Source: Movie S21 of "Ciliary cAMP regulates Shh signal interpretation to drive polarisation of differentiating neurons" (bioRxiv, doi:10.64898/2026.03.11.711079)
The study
The authors electroporate chick embryo spinal cords, culture trunk slices ex vivo, and film individual differentiating neurons to test how signalling through the primary cilium, including the Shh pathway protein Smo, relates to the actin cytoskeleton and axon formation. Neurogenin-2 is co-expressed to promote neuronal differentiation.

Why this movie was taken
It is the drug-treated condition, with the Smo antagonist cyclopamine (15 µM) in the medium from the start of imaging; a separate movie shows the ethanol carrier control. Left panel: merge of F-Tractin-mKate2 (magenta, labels F-actin) and GFP-GPI (green, labels cell membrane); overlap looks white. Right panel: the F-Tractin-mKate2 channel alone in false colour, apparently blue for low and red for high signal. Widefield microscopy of image stacks (40-50 sections, 1.5 µm apart). The methods give 5 min intervals for F-actin imaging. The printed clock, apparently h:min, runs from 0:00 to 6:50. No scale bar is visible in the two frames checked.

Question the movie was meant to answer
How are F-actin and cell shape, including any protrusions, arranged over time in a differentiating neuron when Smo is inhibited?

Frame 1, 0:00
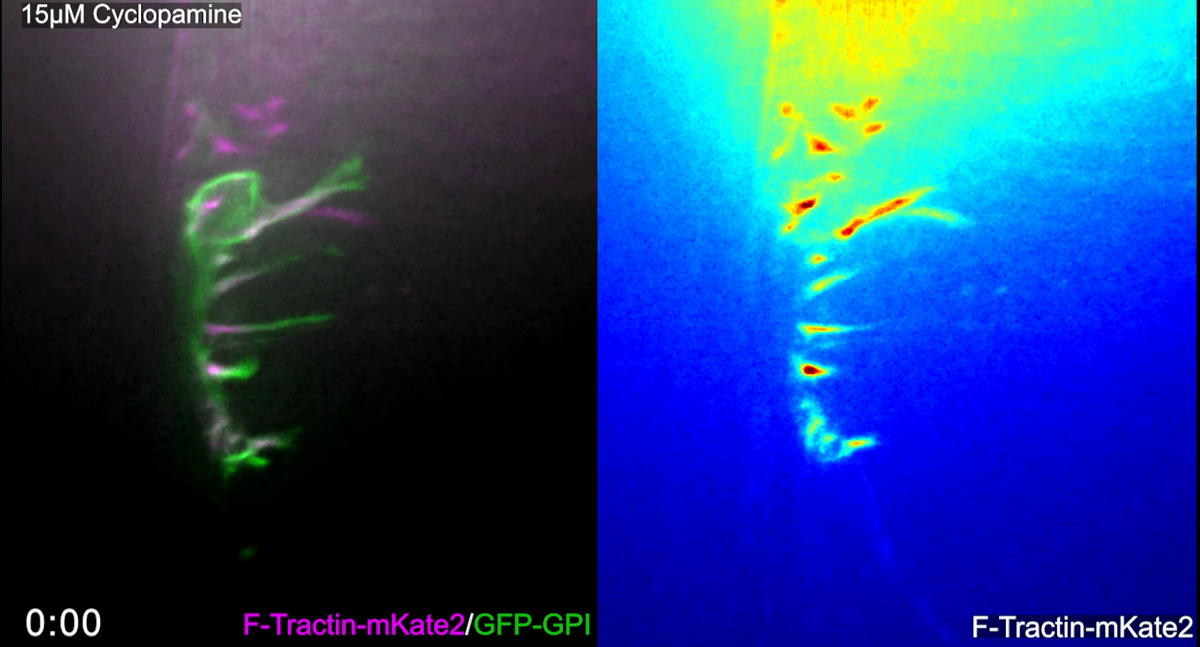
This is a newborn spinal neuron, pushed toward differentiation by Neurogenin-2. In embryonic neural tube, such cells normally detach from the apical surface, settle near the basal, lateral edge and send out an axon. Branched and bundled actin filaments drive the exploratory protrusions, and polarity signals help decide which become lasting processes. Smo transduces Shh at the primary cilium; besides Gli-dependent transcription, it can act faster on the cytoskeleton, as in growth cone turning in other work. Cyclopamine binds and inhibits Smo, so the movie asks whether actin and protrusions remain organised without it.

The neuron is already polarised. GFP-GPI outlines a rounded soma and a long process that runs along what is probably the basal margin, ending in a ruffled, F-actin-containing tip resembling a growth cone; this is probably the nascent axon. Several thin protrusions leave its shaft, all on the same side, and a thicker one with a splayed end leaves the soma. F-Tractin concentrates at the bases of several shaft protrusions while membrane extends beyond, suggesting basal actin foci. Other F-Tractin patches with little GFP-GPI probably belong to neighbouring cells.

Because imaging starts with drug addition, this state largely predates Smo inhibition and serves as the baseline.

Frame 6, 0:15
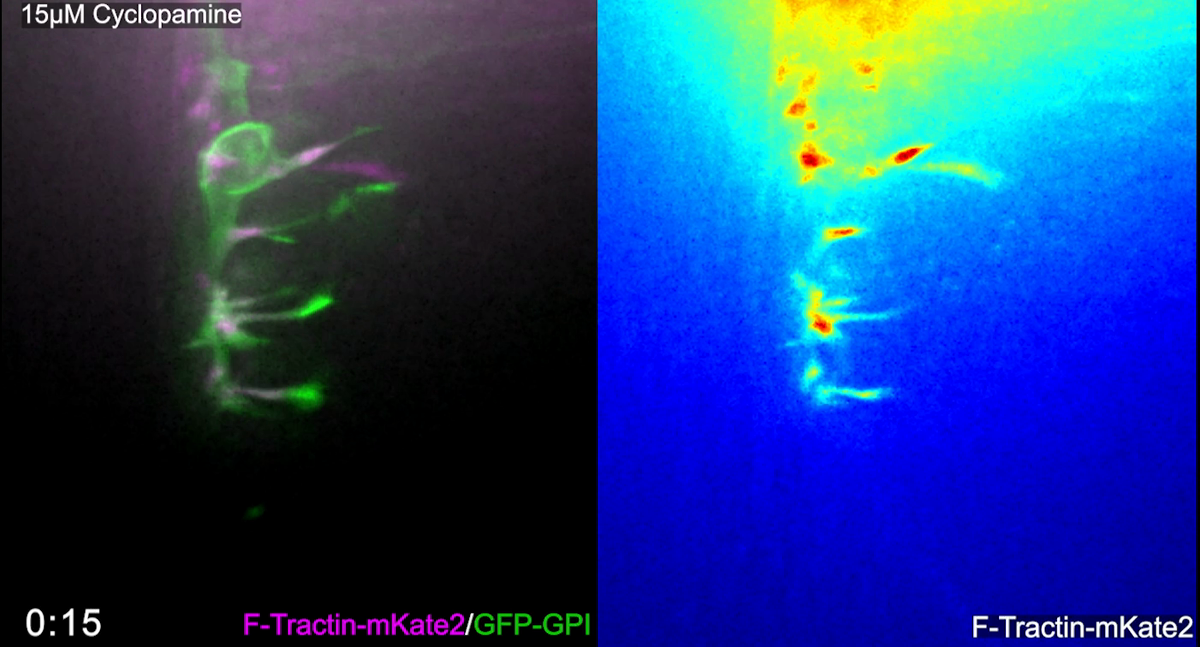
The neuron is rebuilding its side protrusions rather than lengthening its main process: the soma-to-tip distance barely changes, and most of the shared displacement is tissue drift, since a distant speck shifts similarly. Midway along the shaft, a compact F-Tractin focus broadens as several protrusions fan out from it. One carries a swollen, GFP-GPI-rich end, and a short spike now points to the opposite side, so protrusions are no longer all one-sided. The ruffled tip reorganises into a single prominent sideways branch, while the soma's protrusion loses its splayed end and its F-Tractin gathers partway along it.

Local actin assembly probably pushes membrane out at these sites while other protrusions retract. Such turnover within minutes is typical of exploratory protrusions, so it cannot yet be attributed to cyclopamine. GFP-GPI also appears beyond the soma, opposite the long process, so some F-Tractin patches I assigned to neighbours may belong to this neuron, though a focus change could also have revealed this membrane.

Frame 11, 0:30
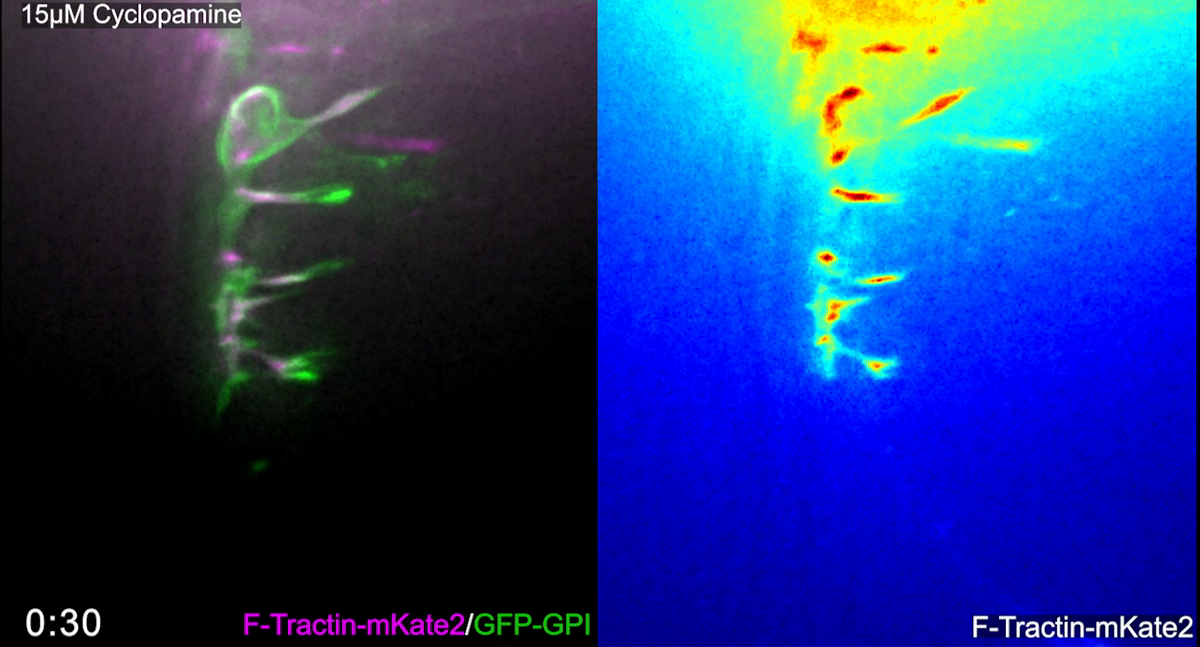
The neuron keeps turning over its protrusions, and its actin is shifting within both soma and process. In the soma, F-Tractin now also forms a curved band along the cortex facing away from the long process, while the cell body narrows from round to teardrop-shaped. This could be cortical actin assembly or actomyosin contraction, though myosin is not labelled.

Along the shaft, the compact mid-shaft focus first intensifies, then gives way to several smaller foci, and the opposite-side spike disappears. The protrusion nearest the soma first reaches out thinly, then becomes shorter and thicker, with F-Tractin along its stalk and membrane swelling at its end, consistent with partial retraction. The tip's side branch splits into fingers around an F-Tractin focus, and a short new spike points forward along the process. The soma-to-branch distance is nearly unchanged, so exploration has not yet become sustained elongation. Actin remains dynamic 30 minutes into cyclopamine, but whether Smo inhibition alters its organisation is still unclear.

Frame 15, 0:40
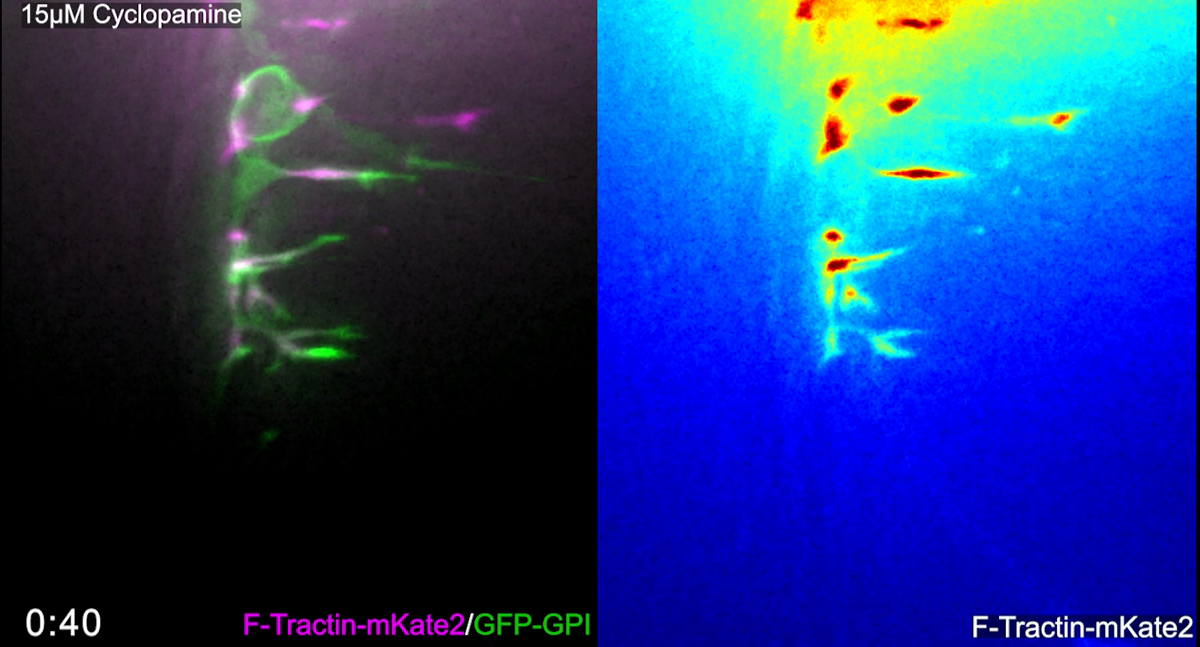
The neuron is re-extending one side protrusion while withdrawing another. The protrusion nearest the soma, which I read as partly retracted, now lengthens to a tapered tip. Its base widens into a membrane cone, and its F-Tractin shifts from the base to a bright patch partway out. This could be an outward-travelling actin patch, as in the actin waves of other neurons, or loss at the base with new assembly further out.

The soma's thick protrusion does the reverse: its F-Tractin collapses to a compact focus at the cell surface by 0:35, and the soma rounds again. A faint membrane process runs outward from there, perhaps a thin remnant or a branch coming into focus. The curved cortical band breaks into foci, with a strong one at the soma–process junction.

At the tip, the side branch stays forked, while the forward spike lengthens and then largely fades. The main process gains no clear length, so actin remains mobile under cyclopamine without sustained elongation yet.

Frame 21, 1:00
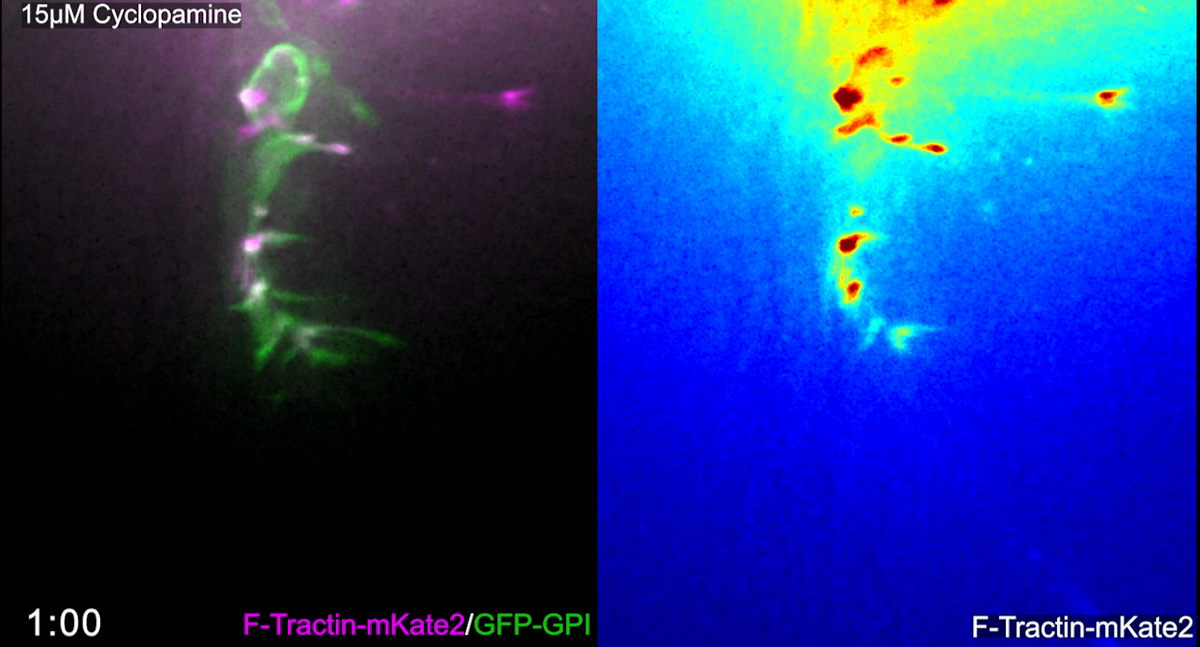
The neuron is withdrawing its proximal protrusions while its distal end spreads. In the protrusion nearest the soma, F-Tractin first stretches further out along the stalk, favouring outward redistribution of actin. This does not sustain growth: by 0:55 the thin membrane beyond it is gone and F-Tractin is compacted in a terminal bulb, and by 1:00 the protrusion is a short stub. Actomyosin contraction or loss of adhesion could both explain this. The long mid-shaft protrusion also shrinks to a short spike, yet F-Tractin foci persist on the shaft, so actin-rich sites can outlast the protrusions they carry. The near-identical 0:45 and 0:50 images may be a repeat, so they are not evidence of a pause.

The soma's faint process shortens, its F-Tractin concentrates on the side facing the margin, and the cell body narrows. At the tip, the side branch lengthens, then splays beside a broader membrane sheet. Allowing for drift, the main process may have gained slightly in length, but one small gain is not yet sustained axon growth.

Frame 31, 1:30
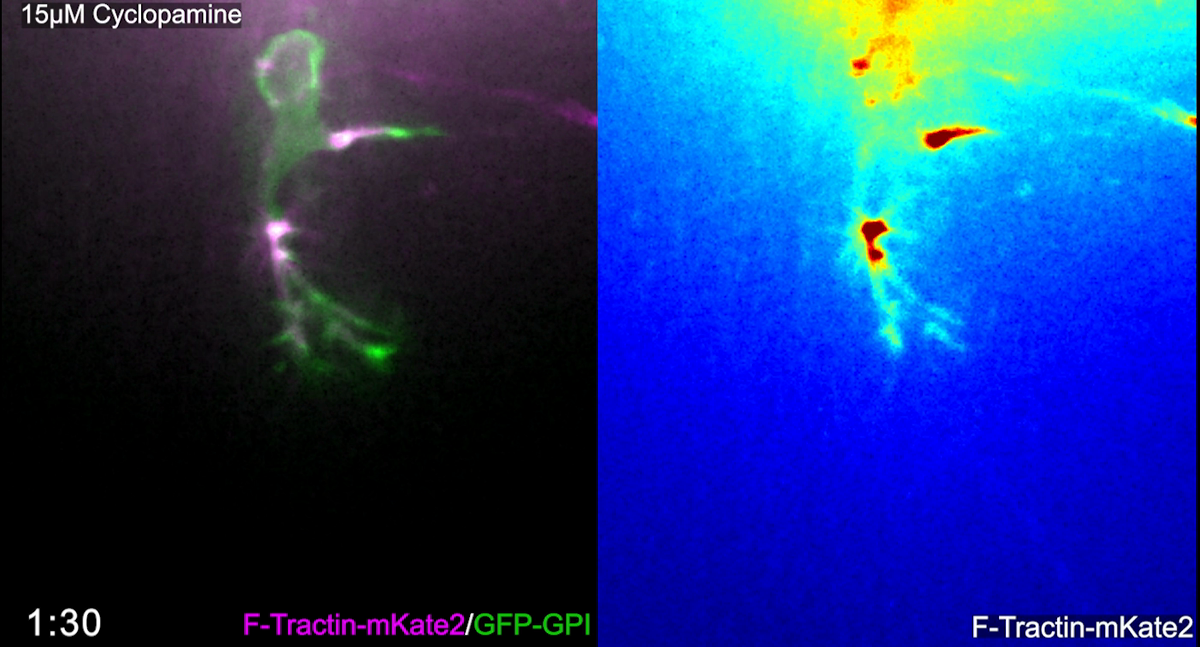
The neuron reuses its shaft actin foci as launch sites while its distal end reorganises into a fork. By 1:05 the mid-shaft focus has sent out a long protrusion with a GFP-GPI-rich end, supporting my idea that these sites outlast their protrusions. The protrusion is shortening by 1:20 and gone by 1:30, as F-Tractin enlarges at its base, probably through retraction plus local assembly. The protrusion nearest the soma then regrows, with membrane extending beyond a dense F-Tractin base.

Soma F-Tractin spreads across several cortical sites, then fades, perhaps through disassembly or focus. The broad membrane sheet at the tip resolves into two arms lined with F-Tractin, and the side arm swings forward. The segment beyond the mid-shaft focus lengthens modestly.

A neighbouring F-Tractin-labelled tip, resembling a growth cone, moves away trailing a thin process, further than drift explains. Cyclopamine therefore has not stopped all process extension here, though that cell may be more mature.

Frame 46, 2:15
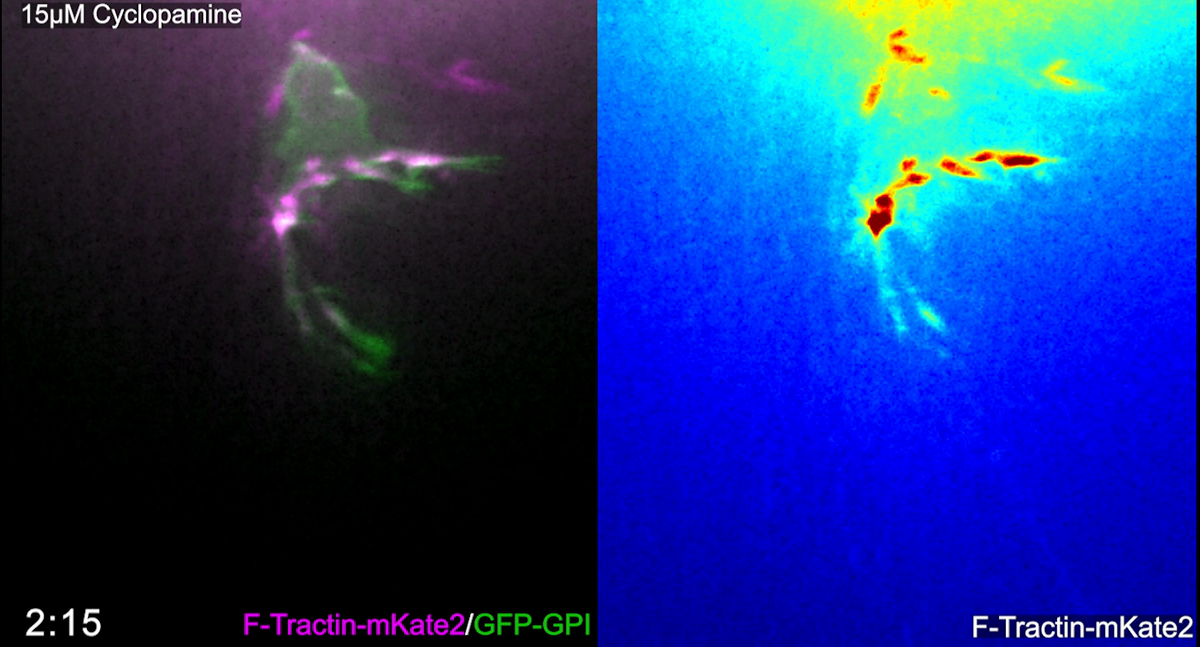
The neuron is regrowing its proximal side protrusion into a rival of the main process, while its cell body shifts along the shaft. The protrusion's dense F-Tractin patch first travels outward and compacts into a bulb as the thin membrane beyond it withdraws by 1:45, much like the earlier collapse. New foci near its base then launch neighbouring protrusions. By 2:15 F-Tractin forms a chain from the mid-shaft focus into a long, partly forked protrusion, about as long as the main process beyond that focus. That suggests competing outgrowth, though its fate is open.

The soma becomes triangular and nears the mid-shaft focus, which barely moves, so the intervening shaft is shortened or absorbed. F-Tractin appears at its rear around 2:00, so rear actomyosin contraction might help, as in other migrating neurons, though pulling from the front is equally possible.

The distal fork narrows and its F-Tractin weakens, with little clear advance. The neighbour's process still stretches to the edge of the field at 2:00, but its tip draws back at 2:10 and again by 2:15. That cell's extension is therefore not sustained either, although part of its process may have left focus.

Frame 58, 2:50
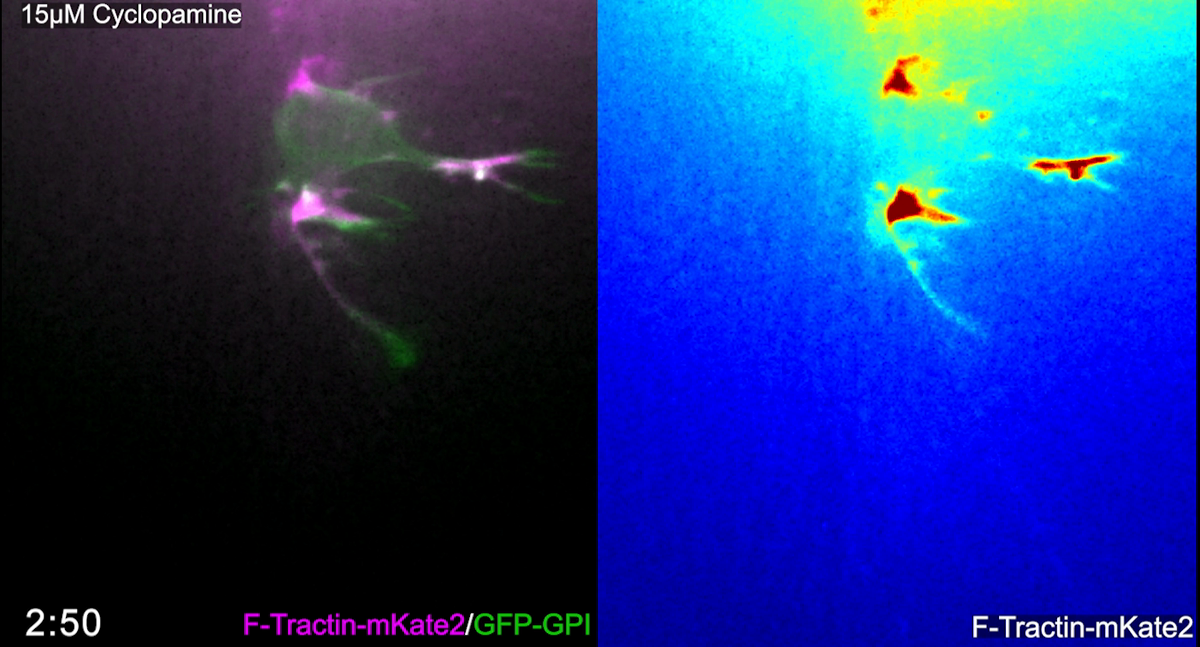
The neuron now carries two competing processes, and the newer one holds more actin. The F-Tractin chain linking it to the mid-shaft focus separates into two dense patches by 2:25. One stays at the focus; the other moves outward, and by 2:50 it branches beneath a splayed, growth-cone-like tip. This process gains modest length beyond drift, supporting my rival reading.

Its root has also changed: by 2:45 a tapered membrane neck joins it directly to the soma, which now sits against the mid-shaft focus. The soma probably advanced and absorbed the shared base, though overlap at different depths could look similar. F-Tractin also condenses at the soma's rear, compatible with rear contraction, if that patch belongs to this cell.

The original process loses its fork, leaving one thin shaft with a swollen, GFP-GPI-rich, F-Tractin-poor end and no net gain, while the focus launches fresh side protrusions. Which process becomes the axon is unresolved, and my initial assignment is less certain. In the carrier-control movie, by contrast, the neuron keeps one lengthening axon with F-Tractin in its growth cone over the same period, so this rivalry fits Smo inhibition, though one cell per condition cannot prove it.

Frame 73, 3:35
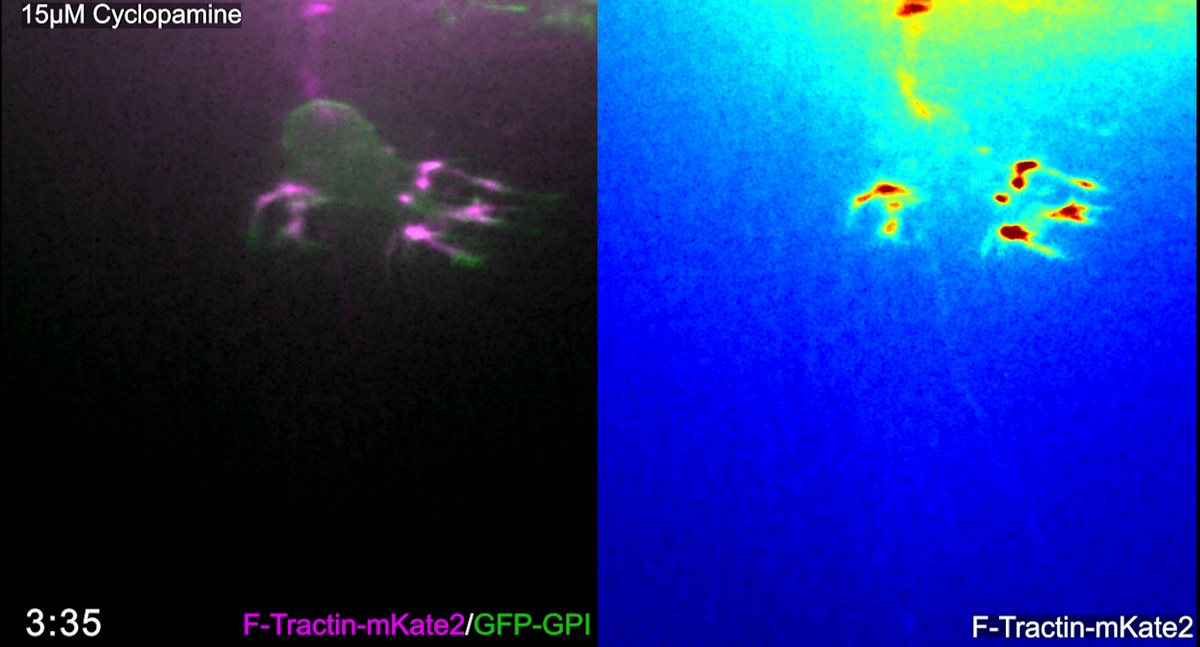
The neuron has lost its single-process polarity and become multipolar. The original process collapses abruptly: at 3:00 it is still at nearly its full length but already tapered and poor in F-Tractin, at 3:05 it is thinner and shorter, and by 3:10 only a faint membrane thread and F-Tractin trace remain. My provisional axon was therefore not stably maintained, although part may have left focus.

Its large basal actin focus breaks up at the same time. F-Tractin appears in several shorter protrusions on one side of the soma and in a forked pair on the other, consistent with redistribution or local disassembly and new assembly. The rival also shortens and joins this cluster as the soma broadens toward it, while a protrusion near the soma's rear extends until about 3:10, then retracts. The rear F-Tractin patch separates from the rounded soma along a thin strand, perhaps a trailing process.

Actin assembly thus persists under cyclopamine, but split among competing sites. Earlier work in chick spinal cord slices saw 17 of 28 neurons abruptly collapse their axons within 4 hours of cyclopamine, while carrier-treated neurons kept extending (PMC7252506). Collapse just over 3 hours in fits that pattern, but spontaneous repolarisation of this one cell cannot be excluded.

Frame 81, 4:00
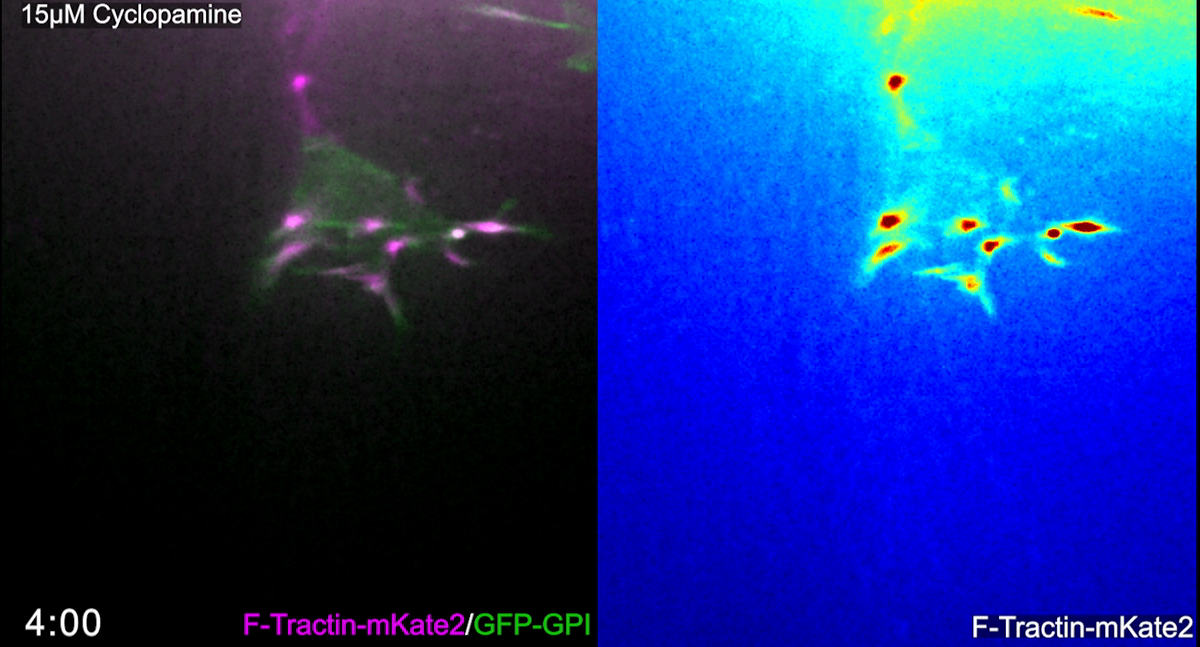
The neuron spreads its front while reducing several competing protrusions on one flank to one dominant, actin-rich process. Until 3:55, that flank still carries three short protrusions. By 4:00, one F-Tractin focus has faded and another is a small remnant, while a single process holds a dense F-Tractin segment with membrane beyond it. This could be selection of one site by local assembly and withdrawal elsewhere, or neighbouring protrusions merging; the five-minute step hides which.

Polarity is not restored, however: the forked pair on the opposite flank persists, and a new branched protrusion grows from the front around 3:50 and lengthens. F-Tractin foci also dot the membrane between the flanks.

The soma changes from rounded to triangular, tapering into the rear strand, where a new F-Tractin focus condenses from 3:50. Frontal pulling against an attached trailing process would fit, though tension is not measured. Actin can still concentrate in one process under cyclopamine, but whether this one lasts is unknown.

